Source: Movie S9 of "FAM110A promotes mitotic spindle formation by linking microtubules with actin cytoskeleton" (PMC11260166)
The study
The authors use human RPE1 cells to study FAM110A, a protein phosphorylated by the kinase CK1, and test what both do to actin filaments and microtubules during cell division.

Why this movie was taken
It is the drug-treated member of a pair; Movie S8 shows control cells. The cell is treated with PF670462 (1 µM in the matching figure), a CK1 inhibitor. It stably expresses a GFP-tagged shuttling actin chromobody (sAC-GFP), a nanobody probe that labels actin inside living cells, including the nucleus. Microtubules are labelled with the live dye SiR-Tubulin. Left panel: SiR-Tubulin (grey); middle: sAC-GFP (grey); right: merge, microtubules magenta and actin probe green. Single confocal plane (Airyscan), chosen where the nucleus is widest, in a cell with duplicated centrosomes about to enter nuclear envelope breakdown. One frame every 25 s; the printed clock (min:s) runs from 00:00 to 06:40. Scale bar 10 µm.

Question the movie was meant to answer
When CK1 is inhibited, how do actin and microtubules behave, in time and position, as the cell enters mitosis?

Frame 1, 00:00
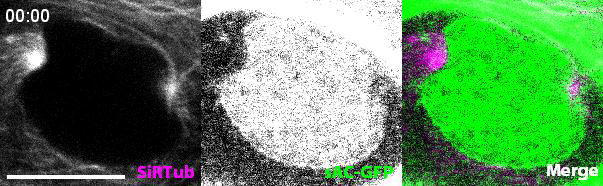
This RPE1 cell is in late prophase, with its two centrosomes already apart on nearly opposite sides of a nucleus that is still sealed. SiR-Tubulin marks both microtubule asters and is absent from the nuclear interior, so the envelope still keeps microtubules out. The stronger aster sits in a deep notch of the nucleus, probably because microtubules and envelope-bound dynein press the centrosome against it. The opposite aster looks weaker, either because it nucleates less or because it lies partly outside this plane. Other microtubules skirt the nuclear surface.

The actin probe fills the nucleus and is sparse in the cytoplasm around the asters. That probably reflects a freely shuttling pool of probe and actin monomer, since no nuclear filaments are resolved, though the near-saturated display could hide them. The strong actin signal beyond the nucleus on one side is probably cortex or a neighbouring cell.

Normally, CDK1 activity dismantles lamina and pores, the nuclear and cytoplasmic pools mix, and astral microtubules grow in to capture chromosomes. In other mitotic cells, actin filaments also assemble around centrosomes and the spindle. PF670462 blocks CK1δ/ε, which removes a kinase acting on FAM110A. The test is whether actin still organises at the poles, and when, relative to microtubule entry.

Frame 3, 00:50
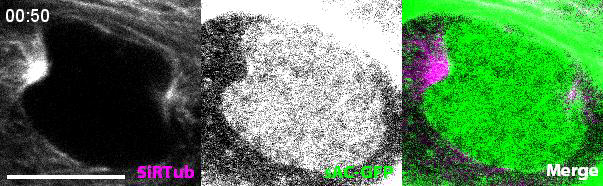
The nucleus is still closed to microtubules, and the cell remains just short of envelope breakdown. The interior stays empty of SiR-Tubulin, while the stronger aster becomes broader and brighter in its notch. That fits prophase centrosome maturation, in which recruited γ-tubulin raises nucleation, though a small shift of the centrosome into the plane would look similar. This centrosome also slides about 1 µm along the nuclear edge without changing its distance from its partner, probably carried by envelope-bound dynein. A tiny microtubule tuft now meets the notch tip, too small to tell pushing on the envelope from a first breach. The opposite aster fades and then reappears as a few splayed fibres, so its weakness probably depends partly on focus.

The nuclear actin probe thins modestly but keeps a clear boundary with the cytoplasm. Early pore disassembly could let this small probe leak before microtubules enter. Bleaching is an alternative, because the bright actin region outside the nucleus dims slightly too, but the cytoplasmic signal does not fall and the clipped display hides the true nuclear loss. No actin accumulation is visible around either aster yet; before breakdown, that absence cannot be attributed to CK1 inhibition.

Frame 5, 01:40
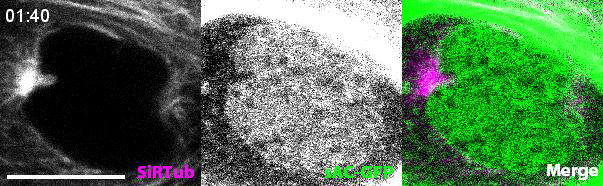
Microtubules from the stronger aster now push a finger of polymer more than 1 µm into the nuclear territory. It appears within the last 25 s, while the centrosome behind it slides another 1 µm or so along and away from the nuclear edge, so the finger is not simply the centrosome moving inward. Growing plus ends, probably helped by dynein pulling on the envelope, could be deepening a still-closed invagination or passing through a first local tear. The merge shows little actin probe along the finger, which leans toward an invagination displacing nucleoplasm, but no membrane marker settles it. Elsewhere the nucleus remains free of microtubules, so breakdown is at most local.

The nuclear actin probe thins by roughly a quarter and its border softens, most clearly beside the aster, while the cytoplasm does not fall and the bright region outside dims only slightly. Leakage through dismantling pores is therefore more likely than bleaching as the main cause. Dark patches in the nucleus are probably condensing chromosomes that exclude the probe.

Neither aster gathers actin yet. With microtubules only starting to indent or enter, this is still too early to read as an effect of CK1 inhibition.

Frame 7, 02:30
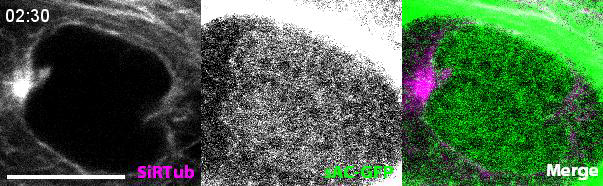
Both centrosomes now press microtubules into the nucleus. The weaker aster first indents its side of the envelope, then by 02:30 extends a thin, slanted bundle about 2 µm inward, so this pole is active despite its earlier faintness. The finger from the stronger aster stays about the same length but tilts. Its persistence without spreading, the smooth nuclear outline and the SiR-Tubulin-free interior favour closed invaginations, probably deepened by plus-end growth and dynein pulling, over an open breach. A strip poor in actin probe beside the new bundle fits displaced nucleoplasm, though a small tear remains possible.

The nuclear actin probe loses about another third and its border with the cytoplasm blurs, while the bright actin region outside the nucleus hardly dims. Leakage through dismantling pores is therefore the better explanation, with bleaching at most a small part; the cytoplasm may not brighten because the escaped probe is diluted or binds cortical actin.

No clear actin cloud gathers at either pole. With the nucleus still largely closed to microtubules, this cannot yet be read as a CK1-inhibition effect.

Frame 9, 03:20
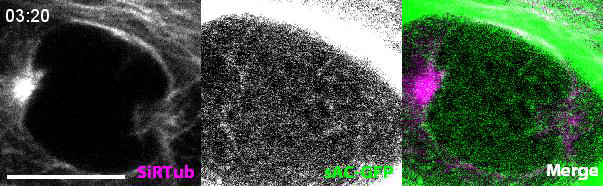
Microtubules from the weaker pole now advance into the nuclear territory on a broad front, the largest incursion so far, and actin marks the boundary they push against. Their thin bundle widens by 02:55 into a sharp-edged wedge, which by 03:20 is a ragged patch about 3 µm deep, while the stronger pole's finger shortens. At 02:55 a narrow actin band about 2 µm long lies exactly along the wedge's leading edge, brighter than the probe on either side. By 03:20 a streak remains there, and an actin rim about twice as bright as its surroundings lines the nuclear edge next to the stronger aster. Human cells, including RPE, are known to build an actin network on the envelope in early mitosis; in U2OS cells it sits on the cytoplasmic face and stays on envelope remnants after breakdown (PMC6634967). These bands are probably that network, so the wedge was probably still bounded by envelope at 02:55. Its ragged front at 03:20 makes a local breach more plausible.

The nuclear probe drops steeply and its border with the cytoplasm almost disappears. Bleaching alone should preserve that contrast, so the two pools are probably mixing through failing pores or a tear. The dark interior shows only that microtubule polymer is absent, because SiR-Tubulin fluoresces mainly on polymer. No actin cloud gathers at either pole, but envelope-associated actin clearly still forms with CK1 inhibited.

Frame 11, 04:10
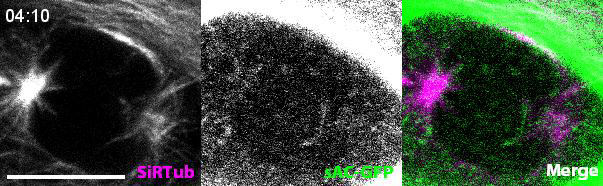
Both poles now send separate microtubule fibres into the nuclear territory, so the envelope is probably open on both sides. The stronger aster, with only a blunt finger and one faint fibre at 03:45, becomes a star with several spikes reaching about 1-2 µm inward. The weaker aster gathers a focused core, and its longest bundle lengthens. Such divergent fibres fit plus ends probing for kinetochores better than one closed invagination. Meanwhile the older cytoplasmic microtubules around the former nucleus thin out.

The nuclear territory becomes poorer in actin probe than the surrounding cytoplasm. Bleaching alone should not reverse that contrast; mixed pools with chromosomes excluding the probe would.

At 04:10 a thin actin arc, about 4 µm long, lies ahead of the weaker aster, near the tips of its invading microtubules. Weaker streaks lined this front before, about 0.8 µm farther out, so the arc is probably envelope-associated actin carried inward on remnants by pushing microtubules or by its own contraction. Neither centrosome gathers a clear actin cloud. In the control of Movie S8 the clearest actin after breakdown is instead a straight cable about 6 µm long between the asters; here the arc runs along the front of one aster and no comparable cable joins the poles. That difference is a candidate CK1-inhibition effect, from one cell each.

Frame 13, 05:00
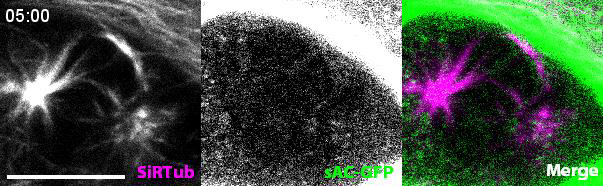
The envelope no longer confines the microtubules, and the cell exchanges its interphase array for a shared spindle. By 04:35 the stronger pole shoots out two straight bundles about 4-5 µm long. By 05:00 it has more, and one curved bundle nearly reaches the weaker aster across the former nuclear interior. This probably reflects plus ends growing freely, then being stabilised by chromosomes or by overlap with opposing fibres; the bend suggests compression or deflection around chromosomes. At the same time SiR-Tubulin in the cytoplasm beyond the asters falls to about a third of its starting level, while the neighbouring microtubules stay steady, so bleaching is not the cause. In flat HeLa cells the last interphase microtubules are lost rapidly as breakdown dilutes free tubulin (PMC5778756), and the same probably happens here.

The centrosomes also draw together, from about 11 to 9 µm apart, while the microtubule band along the old nuclear edge moves inward. Loss of the nucleus as a spacer, with inward pulling by motors on the new bundles, could explain both, though tilt out of the plane could contribute.

The actin arc is gone by 04:35, leaving a short streak beside the weaker aster that fades by 05:00, so the envelope network has probably dispersed or left the plane. No actin cloud surrounds either pole despite vigorous microtubule growth. Over these times the Movie S8 control still shows line-like actin in the spindle region, which this cell largely lacks.

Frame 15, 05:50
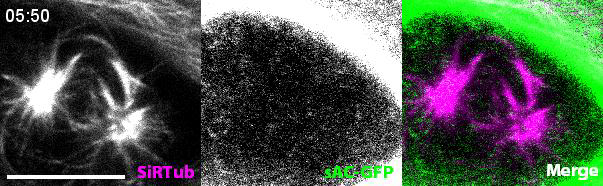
The two asters now act as poles of a short, bipolar prometaphase spindle. The weaker pole splays fibres in all directions by 05:25 and nearly matches its partner in SiR-Tubulin by 05:50. Nucleation probably rises there, perhaps fed by tubulin from the lost interphase array, though the pole may also move into the plane. The centrosomes close from about 9 to 7.8 µm, probably because inward motor forces outweigh Eg5-driven separation; tilt could contribute.

The curved bundle spans both poles by 05:25, then loses its middle by 05:50, leaving a straight, bright stub at the weaker pole and a straight spike at the stronger one. Bundles ending inside the spindle fit early kinetochore fibres, but the link may have left the plane. The old nuclear-edge band now joins the weaker pole, and an outer arch links it toward the stronger. Fine microtubules fill the interior around a darker core, probably chromosomes.

The actin probe stays low and diffuse, with no polar cloud; a last faint streak at 05:25 near the weaker pole is lost in noise by 05:50. The Movie S8 control still shows line-like actin above noise at 05:50, so the difference fits weakened spindle actin under CK1 inhibition, although the control signal is fading too and clipped display could hide weak filaments here.

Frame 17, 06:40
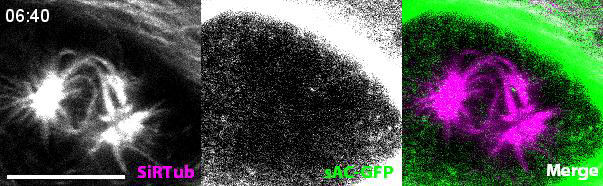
The two asters are consolidating a compact prometaphase spindle. Microtubules bridge the poles around the dark core: by 06:15 the outer arch has thickened into a continuous link from the stronger pole into the old nuclear-edge band, and the stronger pole's spike is no longer separate. The weaker pole's stub turns more upright and reaches the arch by 06:40, so it is probably part of a bridging bundle rather than a kinetochore fibre ending inside the spindle. Curved bundles frame the core, probably because antiparallel fibres are crosslinked around chromosomes, though drift through the plane could reveal them too. The poles approach by only about 0.6 µm, to just over 7 µm, so their collapse is slowing, perhaps as bridging bundles resist compression. The cytoplasm around the spindle is now nearly cleared of interphase microtubules.

The actin probe forms no polar cloud or lasting filament. A speck outside the stronger aster at 06:15 and another between the weaker pole's bundles at 06:40 each appear once. This CK1-inhibited cell therefore enters mitosis and builds a bipolar array without conspicuous spindle actin. The Movie S8 control holds its poles about 12 µm apart late in its movie and showed an actin cable between the asters earlier, so both spindle actin and spindle length differ, but one cell of each cannot show that inhibition caused it.

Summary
Two centrosome-based asters convert a nucleus closed to microtubules into a spindle once its envelope fails. At 00:00 the centrosomes lie about 12 µm apart across the nucleus, which retains the actin probe. The stronger centrosome slides more than 2 µm along the nuclear edge by 02:30, and by 01:40 it pushes a microtubule finger into the nuclear territory, probably along an envelope invagination, while the nuclear probe thins. By 03:20 the probe's nuclear boundary has almost gone, so the pools have probably mixed. The weaker aster's microtubules now advance about 3 µm inward behind a thin actin band. That band, an actin rim near the stronger aster at 03:20 and an arc at 04:10 are probably the envelope-associated actin network known from human cells (PMC6634967), here carried inward and then lost.

From 04:10 both asters send separate fibres inward, and by 05:00 bundles several micrometres long cross the former nucleus. Meanwhile the interphase microtubules in the cytoplasm largely disappear. The poles approach, to about 9 µm at 05:00 and just over 7 µm at 06:40. Curved bundles link them around a dark core, probably chromosomes, forming a compact prometaphase array. Actin organises little inside it, while strong probe signal persists beyond the spindle region.

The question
With PF670462, microtubules enter from both poles between about 01:40 and 04:10 and build a bipolar array by 06:40, so CK1δ/ε inhibition did not prevent these steps here. Actin appears at the nuclear boundary between about 02:55 and 04:10, ahead of the weaker aster, but forms no lasting accumulation at either pole or along spindle microtubules. The control in Movie S8 also lacks a lasting polar cloud; it differs in having a straight actin cable about 6 µm long between the asters from about 03:20 to 04:35, and line-like actin above noise until about 05:50. The treated cell has no such cable, and its linear actin sinks into noise by 05:50. This fits CK1 activity supporting spindle actin, possibly through FAM110A, but neither FAM110A nor its phosphorylation is shown. One cell of each, one plane and clipped displays cannot exclude weak or out-of-plane actin; later mitosis is not shown.

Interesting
1. The nucleus loses actin-probe contrast by 03:20 while most of it remains free of microtubules. Pore disassembly may mix small proteins before the envelope opens widely to microtubules. I am fairly confident, because the nuclear signal falls by more than three quarters while the cytoplasm stays level and the bright signal outside dims by about 15%. Imaging a tagged pore protein, an inert nuclear reporter and an envelope marker together would test the order.

2. The poles close by roughly 5 µm, from about 12.5 to just over 7 µm, whereas in the Movie S8 control they stay about 12-13 µm apart. Inward motor forces may exceed Eg5 pushing once the nucleus no longer spaces the centrosomes, and weak spindle actin may permit more collapse. The approach is clear, though tilt could exaggerate it; the cause is speculative from one cell each. Three-dimensional tracking in control, PF670462-treated and actin-depolymerised cells would separate these.

3. The microtubule band along the nuclear edge survives while most of the interphase array is lost, moves inward by 05:00 and appears to join the spindle's arch by 05:50-06:15. The spindle may recycle perinuclear microtubules as well as growing new ones. Confidence is low to moderate, since bundles could drift through the plane. Photoactivating tubulin in the band would show whether old polymer is incorporated.

